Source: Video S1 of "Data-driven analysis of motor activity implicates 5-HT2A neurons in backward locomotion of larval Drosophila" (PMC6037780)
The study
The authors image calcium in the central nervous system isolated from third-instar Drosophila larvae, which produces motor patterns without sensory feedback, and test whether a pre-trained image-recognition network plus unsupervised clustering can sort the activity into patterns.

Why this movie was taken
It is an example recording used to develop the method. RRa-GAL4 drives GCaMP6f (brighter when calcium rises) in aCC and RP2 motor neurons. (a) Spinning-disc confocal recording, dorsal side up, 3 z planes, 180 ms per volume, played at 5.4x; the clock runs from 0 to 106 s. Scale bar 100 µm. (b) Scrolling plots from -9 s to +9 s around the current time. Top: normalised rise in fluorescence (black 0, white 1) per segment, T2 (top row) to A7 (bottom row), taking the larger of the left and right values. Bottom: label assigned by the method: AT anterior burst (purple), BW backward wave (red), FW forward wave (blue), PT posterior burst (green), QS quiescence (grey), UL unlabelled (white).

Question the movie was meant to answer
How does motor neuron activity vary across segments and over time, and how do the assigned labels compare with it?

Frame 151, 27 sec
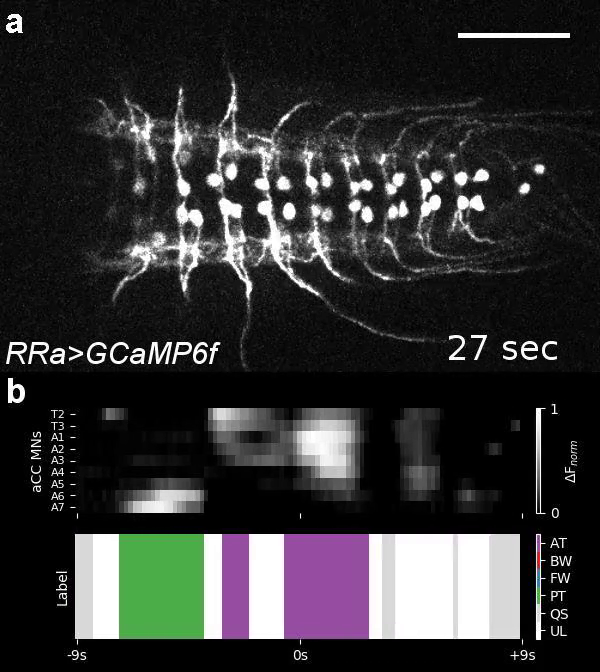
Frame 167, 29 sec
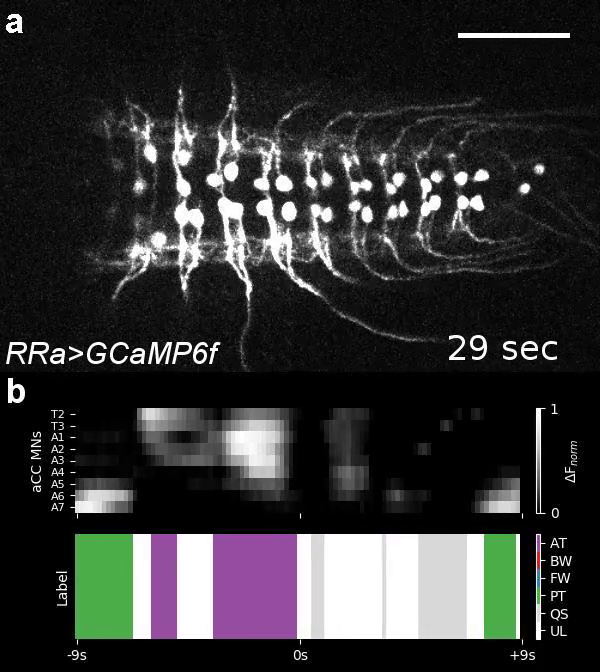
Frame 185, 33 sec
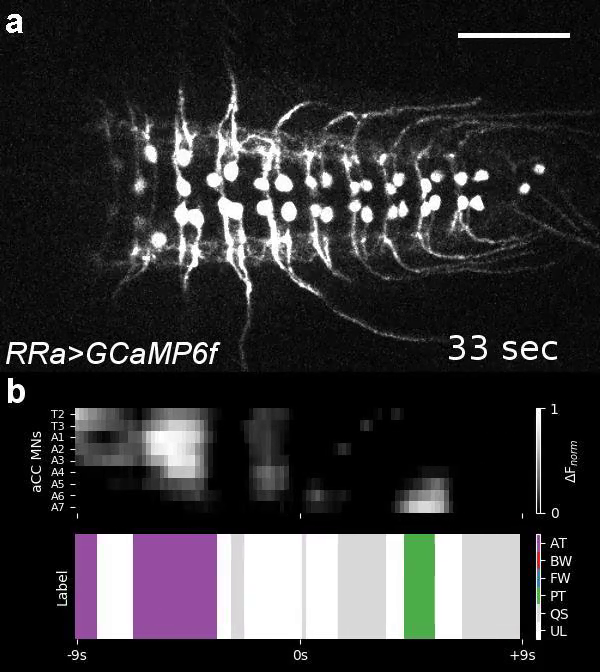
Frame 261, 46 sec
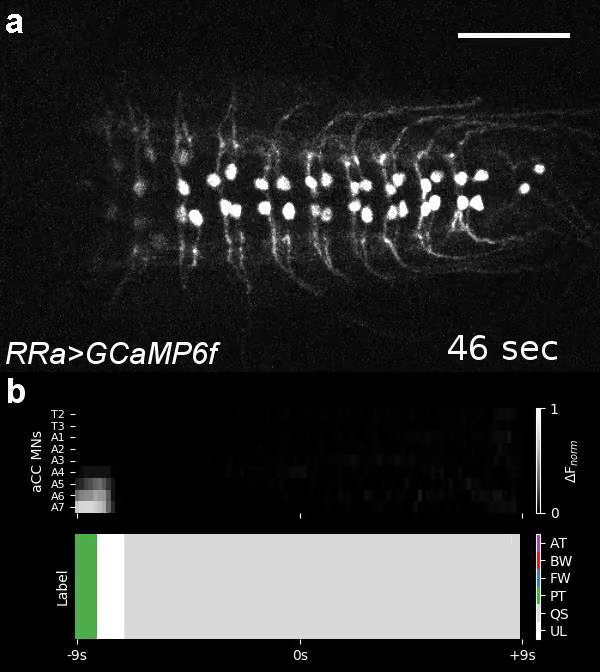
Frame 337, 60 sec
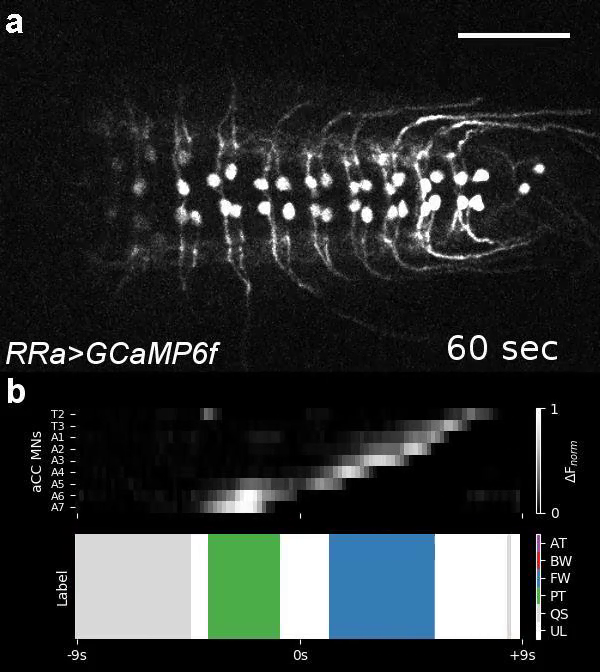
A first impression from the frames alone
A brief thoracic pulse comes with or just before every tail ignition. Seen: the plot shows an isolated T2 pulse of about half a second or more just before or at A7 onset near 19 and 56 s, out of deep rest, with A1 to A5 silent or nearly so. The neurite notes add weaker, one-sided thoracic pulses near 36, 67.5 and 72 s, so all five ignitions within the movie are paired. The two ends of the cord are separated by silent segments, so local spread is a poor explanation. Inference: a long-range command or descending or ascending neuron may start the tail and touch T2 in passing, or T2 may be part of the initiation circuit. The assigned labels leave the pulse unlabelled, so the method discards it. Five cases cannot show cause.

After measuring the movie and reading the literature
Front motor neurons often pulse near tail bursts
In two isolated fly-larva nerve cords, motor neurons near the front gave a brief pulse around the start of 8 of 12 tail bursts, but the pulse did not reliably come first, and in the second cord most such pulses came without a tail burst starting.

When the tail of the isolated larval nerve cord begins a burst, motor neurons at the front often pulse too. The first reader claimed this for every tail ignition, with the front at or before the tail. The decisive tests, cutting the cord or silencing T2, cannot be done on these movies, so cause is untested. What can be counted is 3 of 4 labelled bursts in this movie and 5 of 8 in a second motor-neuron preparation, S3.

At 19 s and 56 s, out of deep rest, T2 neurites on both sides brighten by about 60% for 0.7-1 s. T1 brightens slightly, T3 rises at most 12%, A1 at most 9%, and background is flat. The frames show signal on neurites and exit nerves, so movement or a flash is unlikely. At 37 s a weaker, side-staggered pulse sits on a decaying anterior burst. The 67 s pulse is the head end of a forward wave, and the burst at 68.8 s has none of its own. At 72.5 s the event is one-sided and falls inside a burst.

Order is not fixed: in S1 T2 leads once, ties once and follows once. In S3 the nearest plotted T2 peak falls 0-1.3 s after A7 onset in all five paired bursts, although raw T2 rises ahead of A7 near 4 s.

T2 around tail onset exceeds circularly shifted controls in S1 and S3. Against a tidy T2-tail link, T3 and weakly A2 also exceed chance in S3, the pan-neuronal S2 is null by amplitude, and 12 of 22 T2 pulses have no tail onset nearby. The test was designed after looking.

My reading, about even odds, is loose co-activation of both ends by long-range drive. The paper maps paired longitudinal axons active with posterior bursts, and Liu et al. discuss head extension with tail contraction; connecting either to T2 is my inference. The strong rival is independent thoracic activity or release after waves, which suits the one-sided and unpaired pulses but not the two bilateral pulses from rest. T2 as starter is poorly supported.

The paper plots the 56 s pulse in Fig. 2a without discussing it in the passages read; its average of 218 posterior bursts shows no clear T2 band, though its alignment would blur one. Figs S1d and S4d were not opened. Pulver 2015 reports synchronous distal-segment activity; the T2-with-A7 timing is what remains as new, a modest case worth measuring in all 12 recordings.

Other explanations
1. T2, or a descending cell driving it, starts the tail burst (8%). For: T2 first at 19 s; in S3 raw traces T2 rises ahead of A7 near 4 s. Against: tie at 37 s, A7 first at 56 s; in the S3 plot nearest T2 peak is 0 to 1.3 s after A7 onset in all 5 paired bursts; 4 of 12 bursts lack a pulse. In published work isolated A5-A8/9 cords burst under oxotremorine. Decisive cut or silencing not available.
2. Frequent independent thoracic activity, or both ends released when a wave or anterior burst stops (37%). For: 12 of 22 T2 pulses unpaired; one-sided events at 72.5 s in S1 and at 110, 176, 186 s in S3, with the last two and 37 s following anterior bursts; S2 amplitude null. Against: circular shifts in S1 and S3; two bilateral pulses out of deep rest at 19 and 56 s. Circular shifts do not remove correlation through preceding waves.
3. Artefact (under 5%). Against: raw neurites on both sides, flat neighbours and background. The plot shows only rises over the previous 16 volumes, which sharpens pulses; raw traces still show them.

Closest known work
Nearest: PMC4637366 (opened, passages), Pulver 2015, isolated cord T2-A8/9: synchronous bilateral activity in the distal segments at wave initiation (posterior for forward, anterior for backward), sometimes with no wave; one-sided anterior activity. Same bursts; T2 pulsing with the tail not described in the passages read. What is left as new: the pairing in time of T2 with A7 onset, 8 of 12 bursts in two preparations.
PMC9018013 (opened, passages): posterior bursts and fictive headsweeps as separate events, both increased by a muscarinic agonist; isolated posterior cord bursts under it. No event-by-event timing in passages read.
PMC10409504 (opened, passages): head extension with tail contraction between waves; posterior activity between fictive waves. Closest behavioural match; concerns transverse muscles, not T2 aCC/RP2.
PMC4918770 (opened, passages): suboesophageal and thoracic hot spots; predicts strong functional links from suboesophageal zone to posterior abdomen. Different region.
Heckscher et al. 2012: known only through its citation in PMC10409504; not opened.

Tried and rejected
Rejected 'every tail ignition' (3 of 4 in S1, 8 of 12 with S3). Rejected 'just before' (clear T2 lead in 1 of 3 in S1). A first classifier that required silent A3-A5 discarded most S3 bursts; replaced by the paper's own labels. Two versions of the chance test disagree for S2 (2 of 4, p=0.046; amplitude, 6 onsets, p=0.42), so S2 is not counted as support. A check failed for memory and was redone in a check.

